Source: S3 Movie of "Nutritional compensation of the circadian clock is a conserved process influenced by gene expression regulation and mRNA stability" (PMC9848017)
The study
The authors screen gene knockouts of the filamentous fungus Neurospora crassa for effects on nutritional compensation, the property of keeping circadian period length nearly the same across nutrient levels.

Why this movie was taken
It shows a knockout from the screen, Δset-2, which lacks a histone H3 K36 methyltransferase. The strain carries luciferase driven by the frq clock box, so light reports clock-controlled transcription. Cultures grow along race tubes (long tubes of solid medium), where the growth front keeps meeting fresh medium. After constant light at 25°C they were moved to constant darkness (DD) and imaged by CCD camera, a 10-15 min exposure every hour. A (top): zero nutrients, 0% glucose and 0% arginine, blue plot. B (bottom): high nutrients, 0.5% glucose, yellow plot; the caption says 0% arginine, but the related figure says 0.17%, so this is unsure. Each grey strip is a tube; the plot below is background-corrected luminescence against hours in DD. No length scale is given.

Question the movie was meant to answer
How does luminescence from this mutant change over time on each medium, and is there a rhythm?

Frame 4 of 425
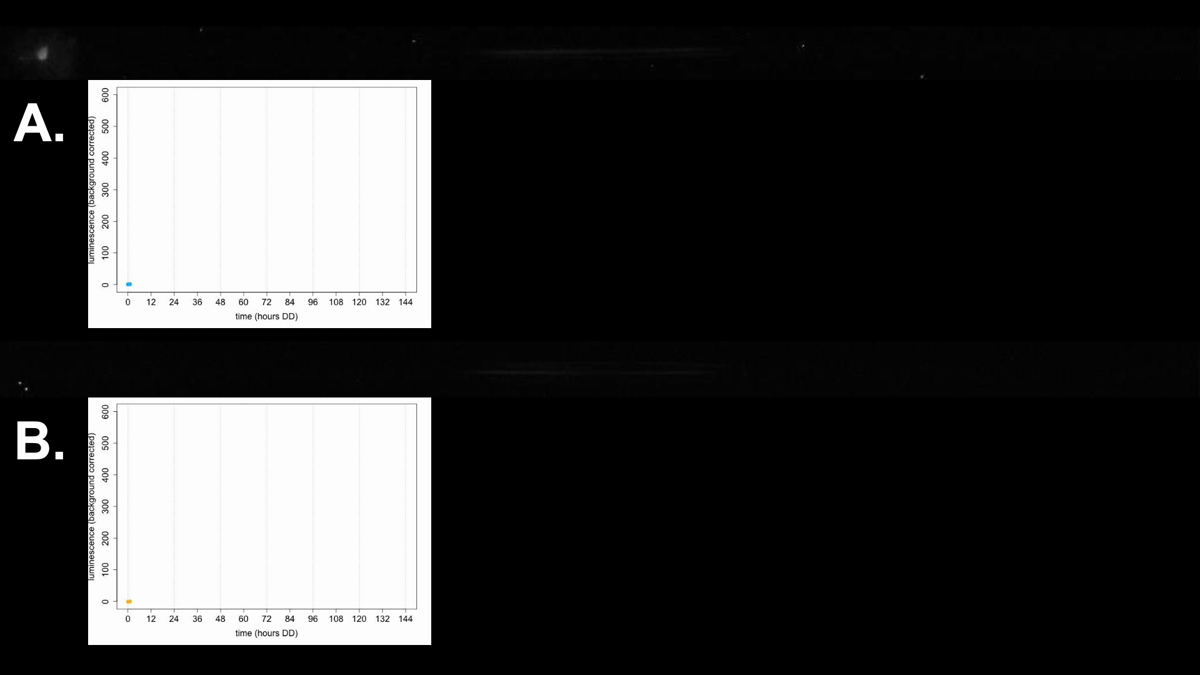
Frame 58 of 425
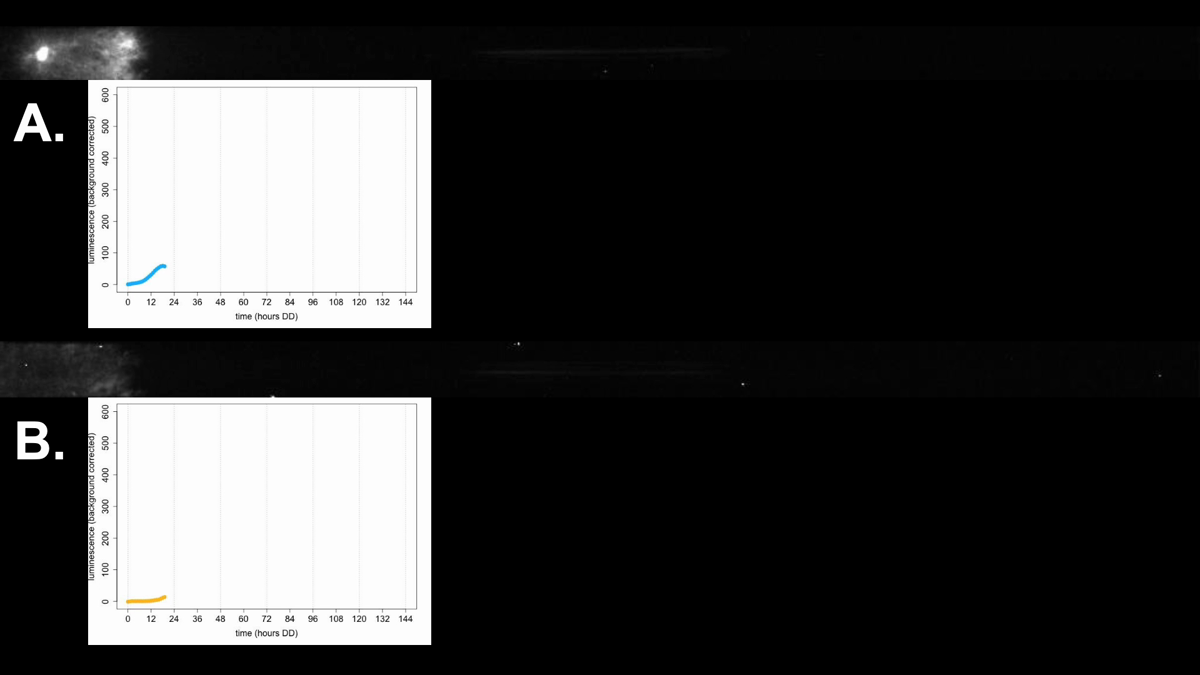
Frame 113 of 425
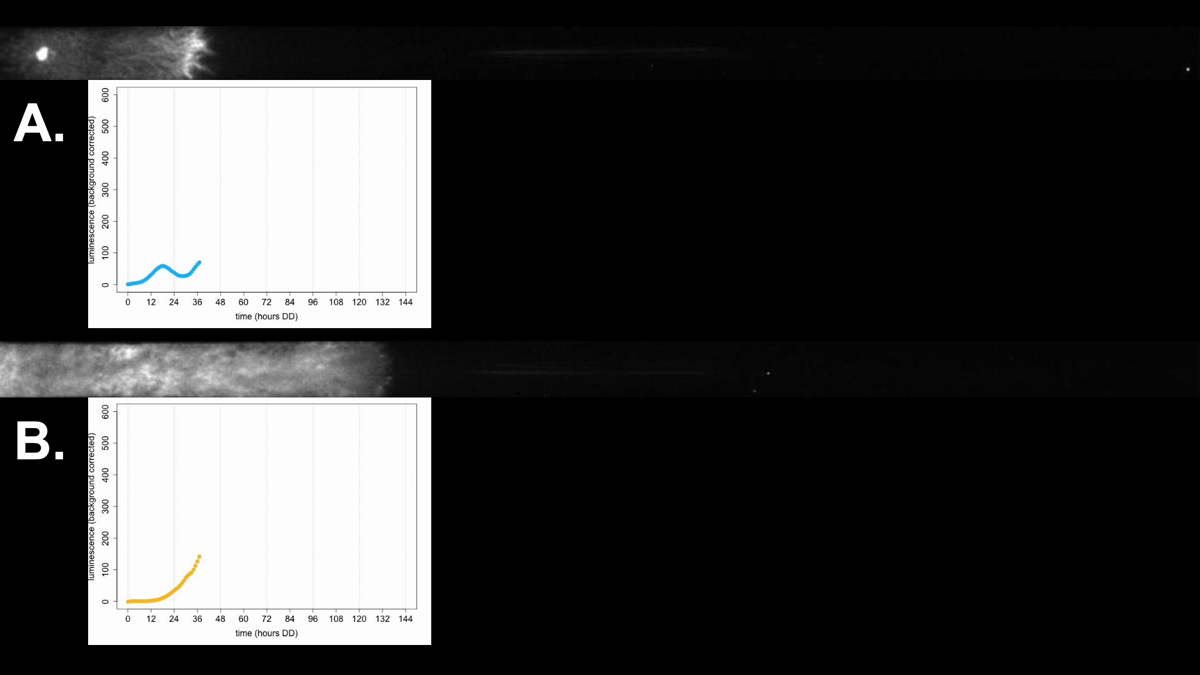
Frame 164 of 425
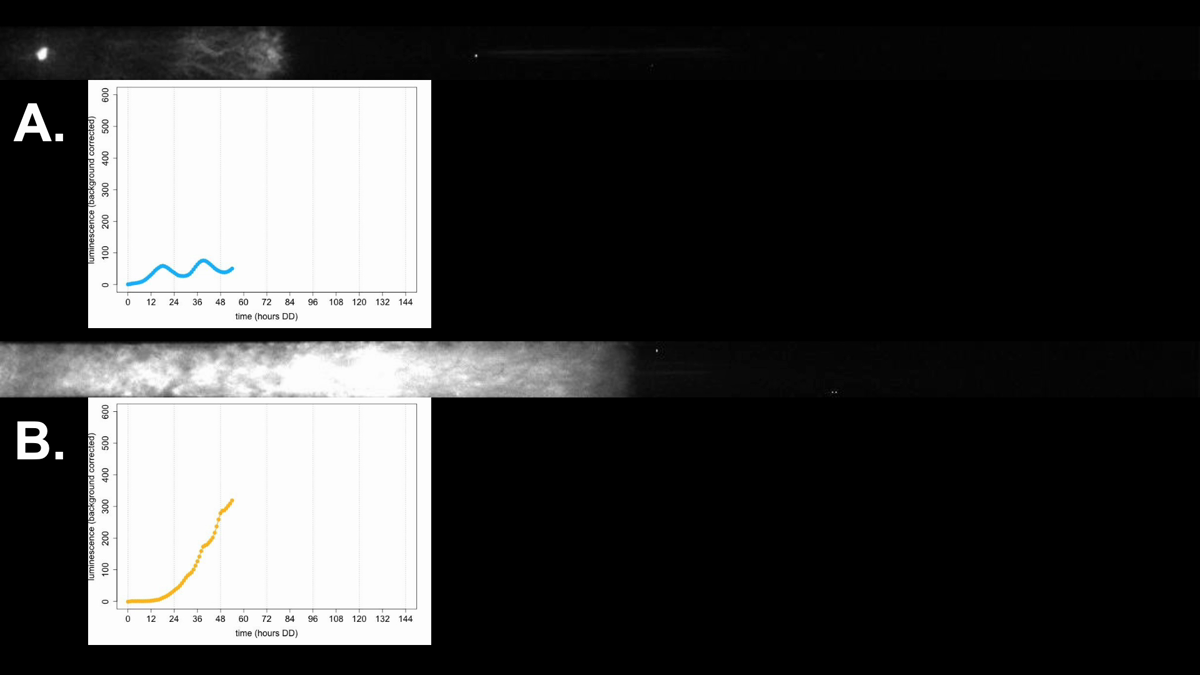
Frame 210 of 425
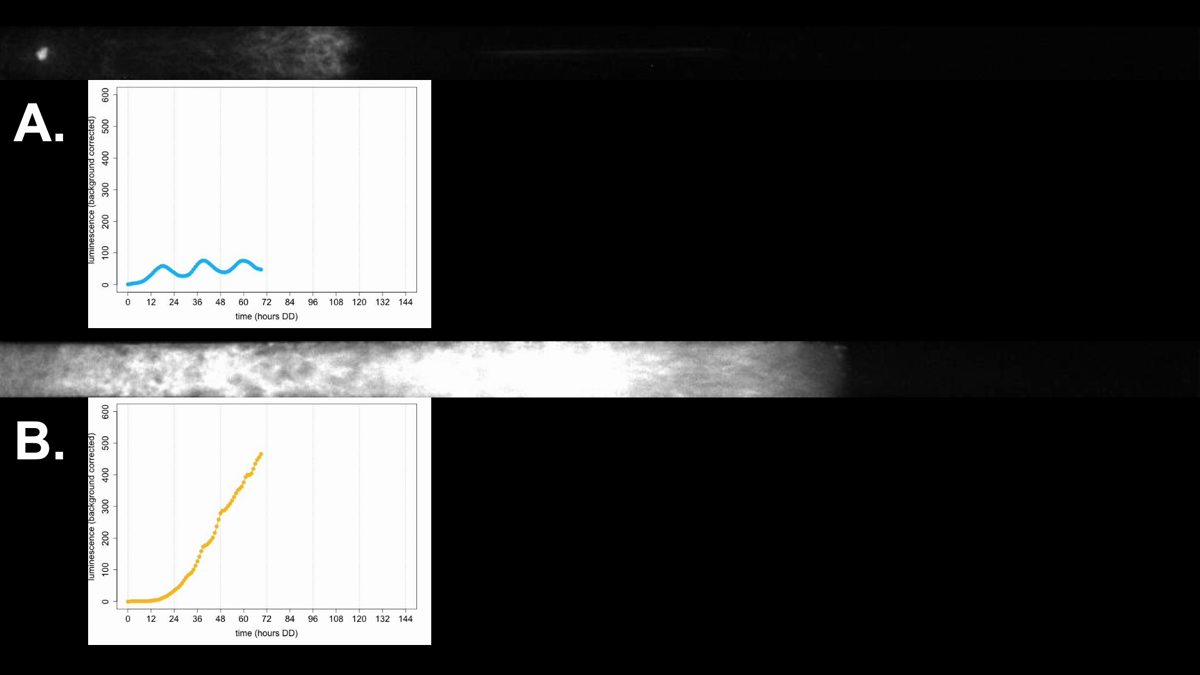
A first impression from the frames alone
A transient bright patch runs backward through established mycelium far faster than the colony grows. Seen: at about 37-40 h an intense patch appears in the older mycelium, clearly present in frame 121 and absent in frames 113 and 133. The notes follow it moving toward the inoculum end at four to five times the speed of the front and then fading. A smaller flare occurred in the oldest mycelium near 31-33 h. Stable luciferase and slow transcription make a promoter pulse this brief and mobile unlikely. Inference: a wave of oxygen, ATP, luciferin, pH or calcium, or bulk cytoplasmic flow through fused hyphae, may be changing light per enzyme. It could be long-range signalling in a coenocytic network, or a physical disturbance such as a gas or liquid change in the tube.

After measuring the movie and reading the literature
Flashes run backward through old mould
In one tube of a clock-mutant bread mould fed glucose, five brief local light disturbances arose in mycelium about a day old, and two of them ran backward through the old growth two to three times faster than the colony was growing.

Three limits come first. This is one tube; the decisive control, wild type on glucose, is clipped in the relevant tissue (37% readable early, 2-3% later); and nothing in the movie tests cause.

A colony carrying a luciferase reporter should brighten and dim smoothly, since light follows slow changes in enzyme amount. The glucose-fed set-2 tube does not. At about 37 h in darkness a bright spot appears at the upper wall in mycelium laid down some 17 h earlier. An hour later it is a broken ring; then a band crosses the tube, and in the next exposure it reaches the inoculum end and leaves the field. It moves at 21-41 pixels per hour against 14.4 for the growth front: mostly two to three times faster, not four to five. Empty agar and the neighbouring tube show no jump in the same exposures, and the hyphal pattern is not displaced.

There are five such episodes, at about 31, 37, 48, 55 and 61 h. All five begin in tissue 15-25 h old. Brightening is visible in four. Only the first two run backward faster than growth. Three open in both directions; the first goes backward only, the third mainly forward. The last three are known largely from dark patches beside a clipped region, and their forward edges move no faster than that region's border. Light at the origin falls 20-32% below its earlier level in three, but not in the two fast events, so a refractory wake, the mark of an excitable wave, is not established. The unclipped whole-tube plot slows close to each dimming (1 of 43 shifts does as well; post hoc). Nothing was found after 65 h, when only about a tenth of the zone is readable.

The likeliest reading is a spreading change in light per enzyme, for instance luciferin entry; luciferin is supplied at only 25 micromolar, and luciferase light can depend on supply (mammalian cells). Liquid or a change in gas access spreading from the wall is a serious rival.

No such event was found in the two readable zero-nutrient tubes, mutant and wild type; the cpsf6 tube gave only scattered hits. Neither mutation nor glucose can be blamed. The paper calls this condition arrhythmic, and its averaged Fig 5A smooths the steps away; Figs 1-4 show other strains. The nearest paper I opened reports stress-provoked, faster, short-range calcium spread in Aspergillus. The test is the unclipped raw images of all four set-2 replicates and of wild type on the same medium, then minute-scale imaging with a constitutive luciferase.

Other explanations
(1) Physical change, e.g. liquid film, condensation, or mycelium lifting so gas access or light escape changes; about 30%. For: two origins at the upper wall and one at the lower; spreading liquid could grow as a patch; no refractory wake in 2 of 5. Against: texture shift <=0.1 px, contrast multiplied, origins keep pace with tissue age. A gas-access change without displacement is not excluded. (2) Cytoplasmic bulk flow carrying luciferase; about 7%. For: the two fast runs are backward. Against: the second opens both ways. (3) Circadian phase wave or promoter pulse; about 5%. Old tissue of tube B undulates (peaks 48, 62, 82, 103, 122, 139 h; intervals 14-21 h), near tube A's 39, 60, 83, 104, 124, and two episodes (38-40, 61 h) fall near tube A peaks; but three do not, and the flash lasts about 1 h at a place. (4) Camera, light leak, cosmic ray, handling; about 2%. Against: several exposures, moving, absent in empty areas. (5) Local lysis; about 1%: tissue and light persist.

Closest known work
PMC9991499 (opened), the nearest: calcium signals spread through Aspergillus nidulans mycelium after cutting, ethanol or salt. Same: a transient signal spreading in a fungal network. Differs: provoked, 4-50 um/s, seconds to minutes, ends within about 1.5 mm. Left as new: apparently spontaneous luciferase-light flashes over hours, repeated in tissue about a day old, two running backward. PMC11189396 (opened): clock synchrony in Neurospora hyphae, advection toward the tip; circadian, forward. PMC5117186 (opened): limits of luciferase as a reporter in mammalian cells; no spatial wave. PMC11227530 (listing only): week-long electrical oscillation in mycelium. PMC7661732 (listing only): glycolytic oscillations in yeast populations. Ten searches found no flashing waves in luciferase-bearing mycelium; they cover open titles and abstracts only.

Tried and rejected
Single-frame artefact or duplicate exposure; displaced tissue; light leak. Withdrawn from my first report: that rings with a recovering dim wake are general. Two-way opening is 3 of 5 and a below-baseline wake 3 of 5, not in the two fast events. The second detector and the dark-dip detector fire on circadian bands and troughs in wild type and cpsf6, so neither serves as a control. The reader's claims of absence in f113 and of 4-5 times front speed were corrected. No absolute speed: no scale.

